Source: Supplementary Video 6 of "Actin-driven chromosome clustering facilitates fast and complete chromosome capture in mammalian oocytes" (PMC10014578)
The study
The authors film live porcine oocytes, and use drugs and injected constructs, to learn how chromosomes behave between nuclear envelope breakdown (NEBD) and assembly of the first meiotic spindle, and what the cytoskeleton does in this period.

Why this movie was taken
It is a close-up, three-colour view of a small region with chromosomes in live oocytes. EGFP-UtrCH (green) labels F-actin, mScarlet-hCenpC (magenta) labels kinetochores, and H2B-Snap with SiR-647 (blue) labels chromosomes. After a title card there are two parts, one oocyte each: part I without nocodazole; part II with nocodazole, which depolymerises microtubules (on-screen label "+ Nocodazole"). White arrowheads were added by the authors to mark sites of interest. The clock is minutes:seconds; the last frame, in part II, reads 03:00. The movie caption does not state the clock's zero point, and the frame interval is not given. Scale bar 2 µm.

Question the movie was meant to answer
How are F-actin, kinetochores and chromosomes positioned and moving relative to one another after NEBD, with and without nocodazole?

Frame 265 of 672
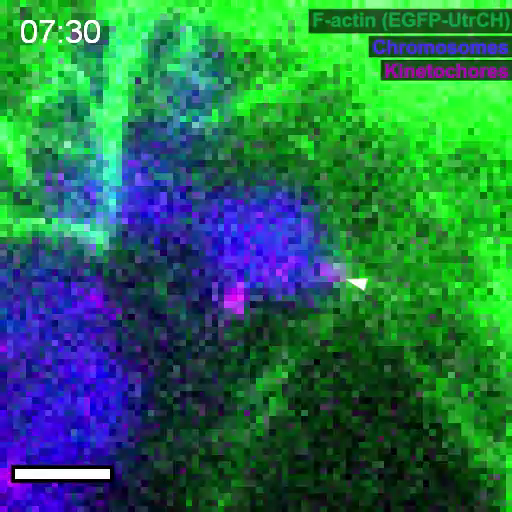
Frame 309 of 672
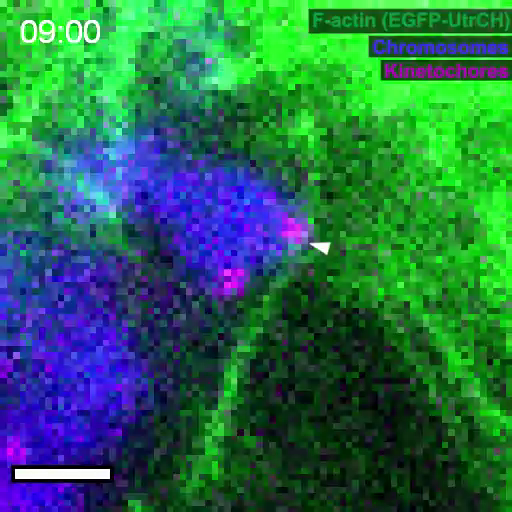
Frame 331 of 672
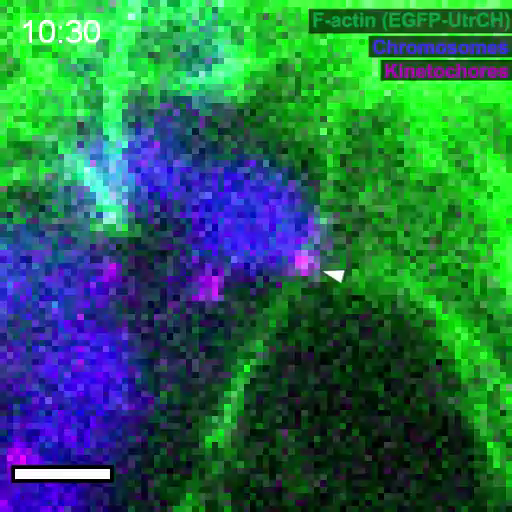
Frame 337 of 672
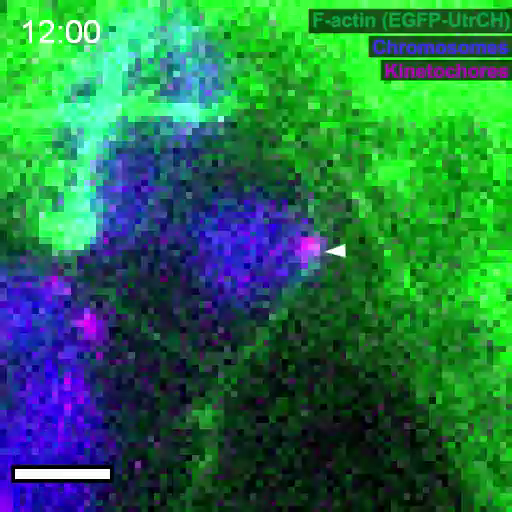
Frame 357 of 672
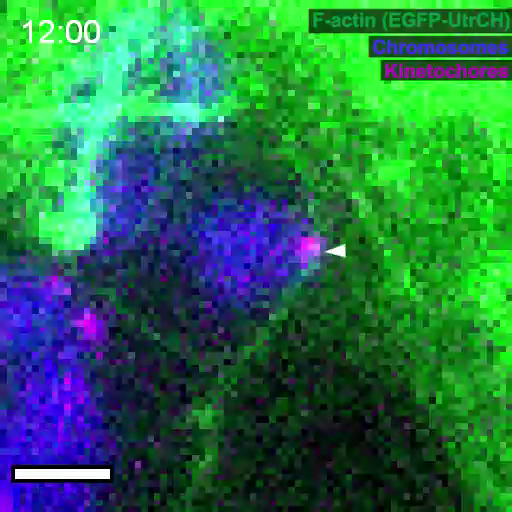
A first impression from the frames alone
The cable may pass the kinetochore tangentially and continue beyond it, as in nocodazole. Seen: besides the long cable on the actin-poor side, a fainter UtrCH line runs from just past the arrowed CENP-C focus toward the actin-rich zone, with pale UtrCH/H2B overlap on the chromatin edge beyond the kinetochore at 10:30. The notes followed only the lower cable. Inference: both stretches could be one filament bundle, with the kinetochore touching its side. That would match part II, where the kinetochore sits partway along a cable. It would explain why the movement is mostly sideways to the cable: a lateral sweep does not need end-on pulling. Two separate filaments ending near the chromosome are not excluded.

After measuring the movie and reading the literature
An actin cable may run past one kinetochore
In one live pig oocyte, at two time points, a faint actin line continues beyond the kinetochore nearly in line with the cable that touches it, so the contact may be with the cable's side; the paper's own figures already show and draw this arrangement.

The tests that would settle this could not be run: part I has no z-stack, the arrowhead hides pixels beside the contact, and no cable was cut. The one test of continuity at the contact came out against it, since the cable's contrast vanishes within 0.25 um of the kinetochore in both images.

The faint second strand is nevertheless real. The movie holds each image for many frames, so the claim rests on one kinetochore, one oocyte, two images. At 09:00 and 10:30 the strand exceeds its brighter flank by 32-33 grey levels; optimised paths in the neighbouring haze reach 14 at the 95th percentile, and 0.6-1.3% match it, with single maxima of 33 and 52. A blurred edge between chromosome and actin-rich cytoplasm cannot give this. At 07:30 the strand is borderline and at 12:00 undetected.

At the two positive time points the strands are nearly in line (bend 17-25 degrees), extend about 3 um each way, and pass 0.05-0.27 um from the kinetochore centre. At 12:00 and 13:30 the bend is 42-47 degrees. The published arrowhead-free panel looks like one curved line. One cable touched on its side is the best reading, about 0.65. Two cables meeting there, or a junction with the right-hand arch, remain possible; the junction path scores higher at 10:30 and 12:00, beside the masked arrowhead.

In the nocodazole oocyte, one kinetochore has cable at least 1 um to both sides at 4 of 7 time points. Other contacts in part I, at 03:00 and 15:00, look terminal by eye, so side contact is not a rule.

The force argument fails. Steps relative to the lower cable were 0.47 um along and 0.51 across, 0.33 and 0.04, and 0.12 and 0.36, with little drift. Three steps cannot separate sweeping from pulling.

The source paper already holds the arrangement: Fig. 5c is this sequence, Fig. 5a' includes side contacts in fixed single sections, Extended Data Fig. 5c shows the nocodazole case, and Fig. 8d draws a cable passing over a kinetochore. The text I read reports shared movement without sorting contacts. Starfish, embryo and human-cell papers describe networks, trapping or pushing. What is left is a count of side against end contacts, in z-stacks.

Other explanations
1. Two cables meeting near the kinetochore or at different depths: about 0.17. For: dip at the contact, fainter upper strand, bend 42-47 degrees later. Against: near-collinear at both positive time points; Fig. 5c looks unbroken. Needs a z-stack; untested.
2. Three-way junction or inverted V with the right-hand arch: about 0.15. Excess of lower-to-right against lower-to-upper paths: -17.3 / -7.4 at 07:30, -17.8 / +28.4 at 09:00, +21.1 / +11.7 at 10:30, +11.7 / +6.9 at 12:00; so the right path wins at 2 of 4. Upper-to-right is +15.2, +10.0, +6.2, +2.2. The arrowhead sits on this spot and was masked, which makes the test weak. Against: in Fig. 5c the arch seems to stop short of the cable.
3. Haze edge or chromosome halo, not a filament: about 0.02. Against: exceeds both flanks and nulls at two time points.
4. Held frames, compression or clipping: about 0.01. Against: line also in the published panel.
5. Terminal contact in other part I sites: by eye, cables appear to start at a kinetochore at 03:00 and at the lower 15:00 arrow. Side contact is thus not general in this oocyte.

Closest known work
Nearest: PMC10014578 (opened; the source). Same sequence shown, and a passing cable drawn in Fig. 8d. Left as new: only naming and counting side against end contacts, which I have not done beyond a few examples.
PMC6080919 (opened, passages): starfish oocyte actin patches; lateral attachments there are to microtubules.
PMC5788506 (opened, passages): starfish chromosomes trapped sterically in a contracting actin network; no kinetochore contact.
PMC12719554 (opened, passages; commentary on Hernandez et al. 2025): embryo nuclear actin gathers chromosomes, coupling ascribed to steric trapping; Hernandez et al. itself not opened.
PMC13258745 (opened, passages): PANEM pushes chromosomes inward in human cells; different network.
PMC5832872 (abstract only): lateral kinetochore-microtubule attachment.

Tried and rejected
Edge-only explanation: tested, rejected at 09:00 and 10:30. Extension to 07:30 and 12:00: borderline and negative. Mostly-sideways movement: not supported. Drift: neighbour moved <=0.4 px. Blue-channel tracking of the right chromosome gave (0, 0.3), (3.3, 0.2), (0.3, -0.5) px, which does not match the kinetochore steps, so it was not used and chromosome-versus-kinetochore motion is unresolved. Co-movement of cable and kinetochore was not measured. Nocodazole tracing failed at 00:00 and 03:00 (ridge ~0 um) and these are not used as negatives. Terminal contacts at 03:00 and 15:00 were judged by eye only. Video 5 gave no test.

